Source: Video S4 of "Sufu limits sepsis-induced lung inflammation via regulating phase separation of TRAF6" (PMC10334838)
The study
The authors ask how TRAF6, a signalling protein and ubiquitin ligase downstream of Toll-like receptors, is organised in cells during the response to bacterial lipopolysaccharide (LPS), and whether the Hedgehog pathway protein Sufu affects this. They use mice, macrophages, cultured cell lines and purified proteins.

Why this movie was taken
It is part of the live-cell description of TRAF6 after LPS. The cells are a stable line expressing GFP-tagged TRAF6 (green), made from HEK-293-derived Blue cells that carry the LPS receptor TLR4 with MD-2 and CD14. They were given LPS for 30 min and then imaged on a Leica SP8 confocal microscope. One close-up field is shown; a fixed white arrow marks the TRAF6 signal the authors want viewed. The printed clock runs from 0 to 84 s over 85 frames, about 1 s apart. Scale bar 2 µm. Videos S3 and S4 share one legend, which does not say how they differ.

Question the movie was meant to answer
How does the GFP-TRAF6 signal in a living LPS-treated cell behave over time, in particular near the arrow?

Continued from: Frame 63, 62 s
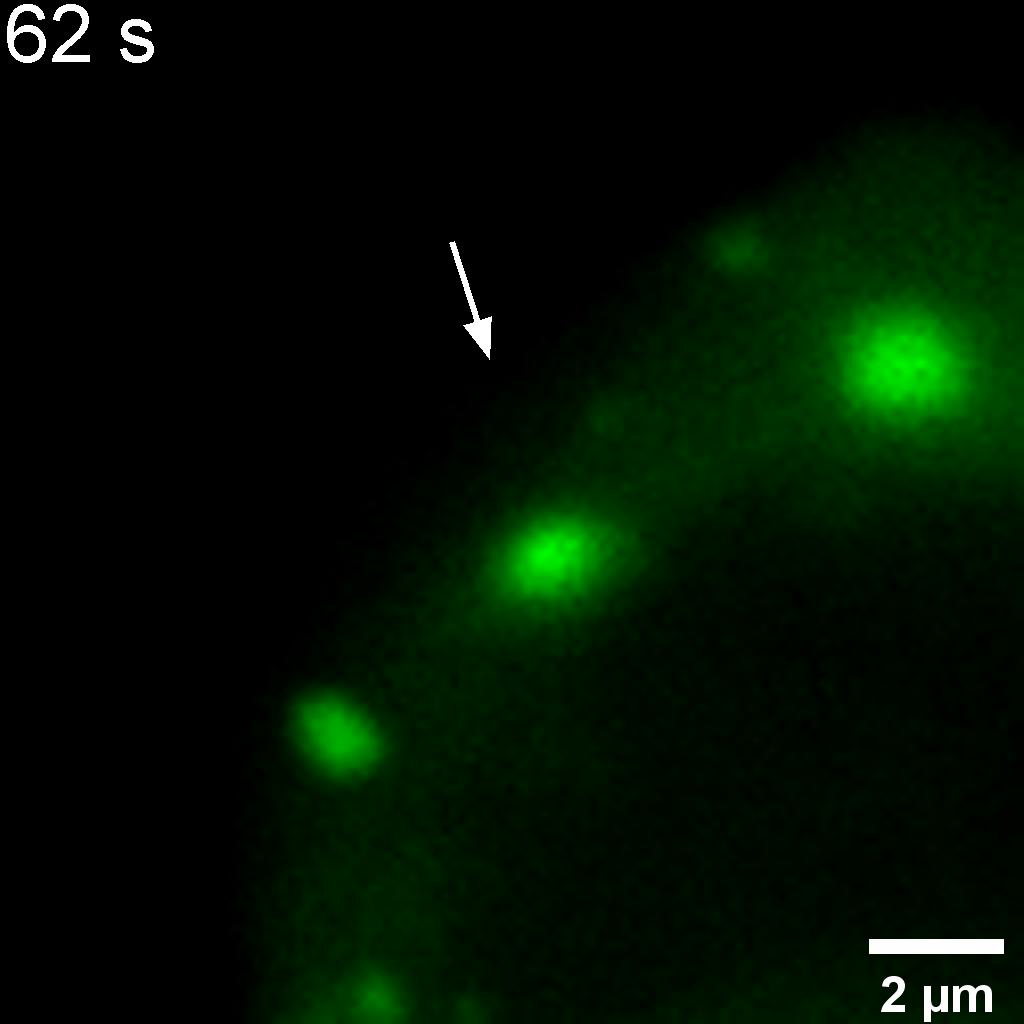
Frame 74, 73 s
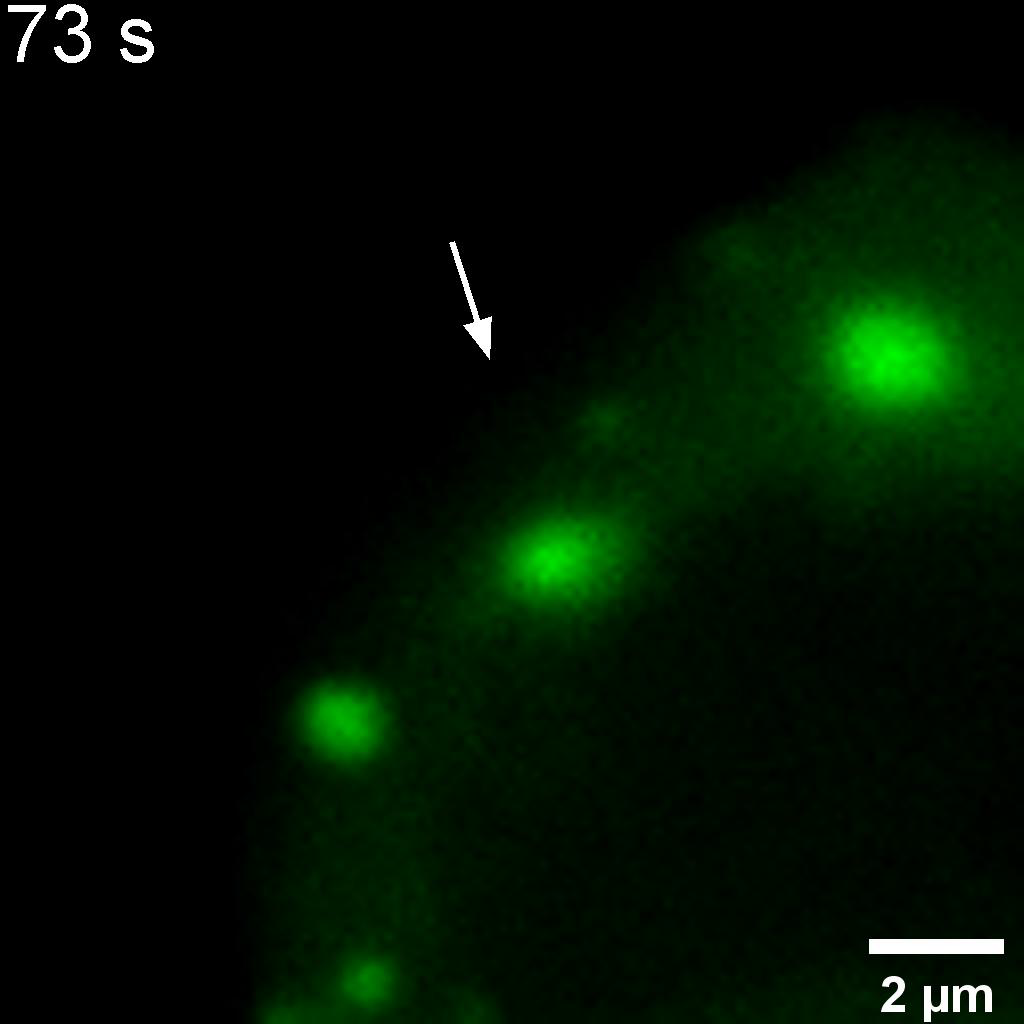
The darkened-and-refilled TRAF6 body regains a nearly round outline: its oval shape at 62 s shortens over about 6 s, and the body then stays compact while moving only about 0.2 µm. This is how a soft droplet would relax once a local force eased, though a lens-shaped body turning would look the same. Its GFP-TRAF6 signal gains little and holds at about three-quarters of its own pre-bleach level nearly 70 s after the probable bleach, so most of the exchange seems complete.

The merged body near the arrow behaves differently. It looks only slightly rounder around 68 s and is oval again at 73 s, with its brightest part off-centre and a dimmer flank on the side away from the refilled body. It also loses about a tenth of its signal over the interval while the refilled body holds steady, so part of it is probably leaving the focal plane, or losing TRAF6. Uneven TRAF6 density, continued squeezing or a second body partly out of focus could explain the flank.

Of two small TRAF6 bodies at the cell edge, one fades while the other becomes clearer. These opposite changes argue against uniform focus drift; movement in depth is likely, but loss and gain of TRAF6 are possible.

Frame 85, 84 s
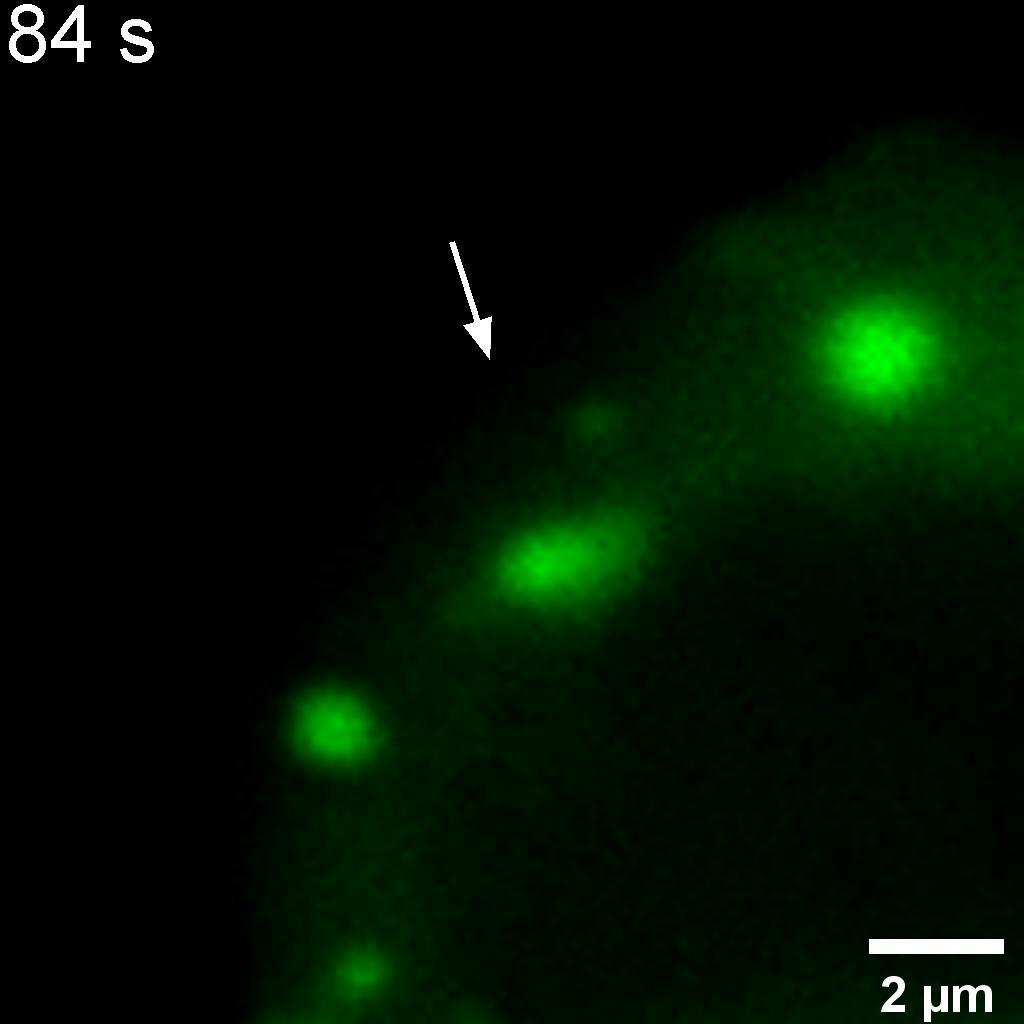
The TRAF6 body near the arrow ends the movie elongated, not relaxed. Its dim flank, on the side away from the refilled body, brightens and extends from about 78 s, stretching the whole roughly along the cell edge to about 2.3 µm, nearly twice as long as wide, from about 2 µm at 73 s. No gap opens, so this is not visible fission, although TRAF6 droplets do divide in other cells (PMC10865109). Continued squeezing or flow could draw out a soft condensate, and the last stretch began only about 7 s before the end, too recently to expect rounding after a slow, 35 s merger. The neighbouring bodies stay round, so any such force must be local. A second lobe returning into focus explains this about as well. The earlier widening of the shortening pair still favours fusion, but this ending keeps it short of proof.

The refilled body stays round and shifts about 0.1 µm, holding near three-quarters of its pre-bleach GFP-TRAF6 signal, consistent with a plateau. Overall, the recovery shows exchanging TRAF6 and the contacts probably show fusion; dependence on LPS remains untested here.

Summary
TRAF6 links LPS-activated TLR4 to NF-κB signalling; in earlier work its multivalent assembly allows ubiquitin-chain building, and TRAF6 droplets fuse, divide and exchange molecules in other cells (PMC10865109). About 30 min into LPS, this cell holds GFP-TRAF6 in a dilute cytoplasmic pool and in concentrated bodies.

Two bodies near the arrow approach by 4–5 s, share a bright bridge by 11 s and look like one compact, nearly round body at 40–51 s. As the pair shortens it widens by about a quarter, with its signal largely kept, as pooling of two viscous droplets would do and tilting would not. From about 53 s the body lengthens again, ending at roughly 2.3 µm. Local force on soft material or a second lobe returning to focus could explain that, so fusion is probable rather than proven.

A separate round body suddenly loses about 93% of its GFP signal at 5 s, very likely by photobleaching, and refills in place with a half-time near 10 s, levelling off at about three-quarters of its starting signal. Unbleached TRAF6 has probably entered from the cytoplasm. This body also moves along the cell edge between about 25 and 40 s, and changes shape before ending round.

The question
The movie answers much of it. The authors made it to show fusion and the arrow marks the fusing TRAF6: two separate bodies (0 s) become bridged (11 s) and then apparently single, wider and round (40 s). The oval at 62 s and longer form at 84 s leave doubt, because one focal plane cannot fully separate fusion from stacking. In companion Video S3, a similar pair merges over about 25 s and stays nearly round, which makes fusion here more believable.

The darkened body at 5 s and its return by 11–40 s show TRAF6 exchange, though that body is not the one the arrow marks, and whole-body recovery cannot by itself tell a liquid from clustered binding sites (PMC9758202). This movie has no untreated cell and no Sufu manipulation, so it cannot show that LPS caused these bodies or that Sufu affects them. In companion Video S1, PBS-treated cells also hold bright TRAF6 bodies, and the bleached one refills more slowly; that is a single example, but it suggests LPS may change the bodies' dynamics rather than being needed for every body.

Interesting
The refilled body stops gaining signal at about three-quarters of its own pre-bleach level. Part of its TRAF6 may be less mobile, perhaps held by ubiquitin chains, or the bleach, which also dimmed nearby cytoplasm by about a fifth, may have depleted the local pool. I am fairly confident of a plateau, not of its cause. Half-body and whole-body FRAP, with a RING-dead TRAF6, would test this.

The same body travels about 1 µm along the cell edge while its neighbours do not share the motion. Motors or local flow could carry it; confidence is moderate. Imaging with labelled microtubules and actin, then nocodazole or latrunculin, would distinguish them.

The large, initially blurred body brightens by about 40% by 84 s while a small body beside it at the cell edge fades. TRAF6 might pass through the cytoplasm from small to large bodies (ripening), but the large one also looks slightly narrower, as a body coming into focus would, and another small body appears. Confidence in ripening is low. Fast three-dimensional imaging of total signal per body would decide.

